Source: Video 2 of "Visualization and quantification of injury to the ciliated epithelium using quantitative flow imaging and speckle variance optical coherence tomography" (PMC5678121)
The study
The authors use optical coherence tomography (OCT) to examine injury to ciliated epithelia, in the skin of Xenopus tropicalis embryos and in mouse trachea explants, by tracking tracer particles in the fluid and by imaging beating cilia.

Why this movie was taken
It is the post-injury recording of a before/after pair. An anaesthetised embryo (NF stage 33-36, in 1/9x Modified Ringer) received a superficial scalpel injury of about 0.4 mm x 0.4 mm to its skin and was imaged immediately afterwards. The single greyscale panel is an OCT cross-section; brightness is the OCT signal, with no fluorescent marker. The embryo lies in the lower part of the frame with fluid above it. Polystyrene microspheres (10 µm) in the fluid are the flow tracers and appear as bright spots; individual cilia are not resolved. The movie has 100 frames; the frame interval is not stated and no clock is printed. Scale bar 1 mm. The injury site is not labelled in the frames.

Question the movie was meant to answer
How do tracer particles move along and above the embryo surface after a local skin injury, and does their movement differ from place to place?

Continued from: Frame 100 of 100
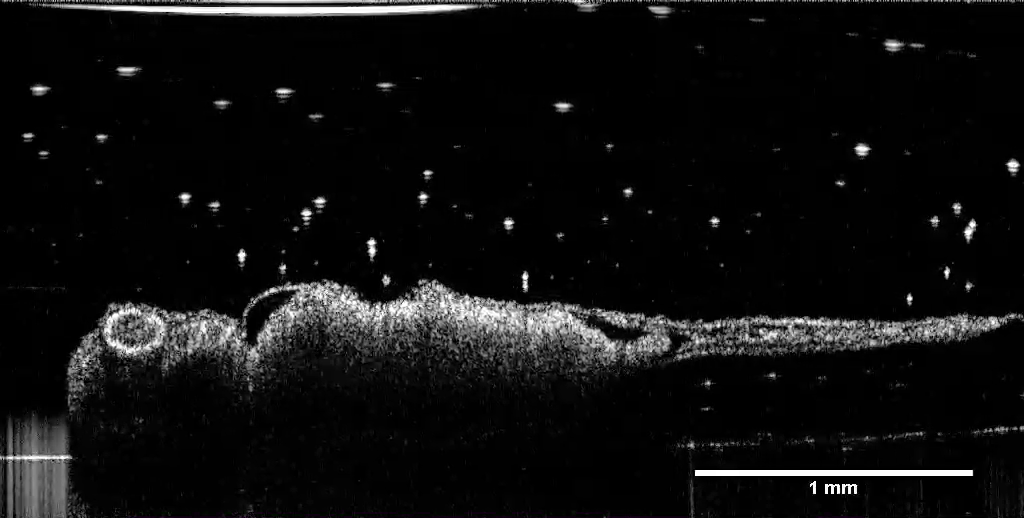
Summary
The embryo's skin works as a distributed pump. From other work, scattered multiciliated cells drive water from head to tail [PMC7616087], and here tracers do so throughout. Drive is strongest in a thin layer: beads skimming the head, rear trunk and tail base move at 8-11 µm per frame (frames 36-65), while beads 0.3 mm up manage 2-4. Fluid is drawn in ahead of the head (frame 27).

Flow changes at the trunk dip, very probably the wound. No tracer skims it. A particle about 75 µm above its floor, perhaps debris, creeps about 55 µm in the whole movie (0.5 µm per frame), and a faint one about 100 µm up makes 1-2 (frames 14-52). At 160-300 µm the speed is 3-4 (frames 91-99). One tracer leaves the front shoulder at frame 52 at about 4 µm per frame, rises about 85 µm by frame 84, and probably continues rising more gently to frame 100. Behind the dip, near-surface speed recovers within about 0.15 mm of the shoulder's crest. The dip's outline does not visibly change, so no closure is seen.

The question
Yes for movement, only partly for cause. Tracers move from head to tail, fastest beside the skin, except over the dip, where speed falls toward the tissue and is roughly ten times lower than at similar heights over the head and rear trunk. Transport therefore persists around a local slow zone.

The paired pre-injury recording supports an effect of the wound: the trunk is smooth there, and tracers within 0.1 mm of it make 8-10 µm per frame (if the frame interval is the same). The post-injury ciliary-motion rendering shows a patch without the bright cellular texture at about the dip and shoulders. What this movie cannot separate is lost ciliary drive from shelter by the new dip, because cilia are unresolved and no tracer reached the floor.

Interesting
First, the slow layer over the dip is where the usual profile turns over: about 0.5, 1-2 and 3-4 µm per frame at rising heights. An unpumped surface dragged by its neighbours would do this. The motion is fairly certain, its cause is not, and the lowest particle may be held by mucus. Tracking many small beads near the floor, and an unciliated dip of the same shape, would test it.

Second, vertical flow has a pattern around the wound. Tracked beads above the front shoulder and the front of the dip mostly rise, and those more than 0.25 mm above the rear trunk all sink, whereas before injury beads over the front trunk mostly sank. Water slowed by the wound is probably pushed up and returns over working skin. Uniform settling cannot explain both signs, but the altered body shape could. Near-skin tracers also climbed somewhat before injury, so the climb alone is not diagnostic. Confidence is moderate; volumetric tracking would test it.

Third, several particles below the tail drift tailward, one for the whole movie at about 3.5 µm per frame. Skin on the lower face may pump too, or flow may be drawn under from elsewhere. Mapping multiciliated cells on both faces, or blocking cilia on one, would test this.

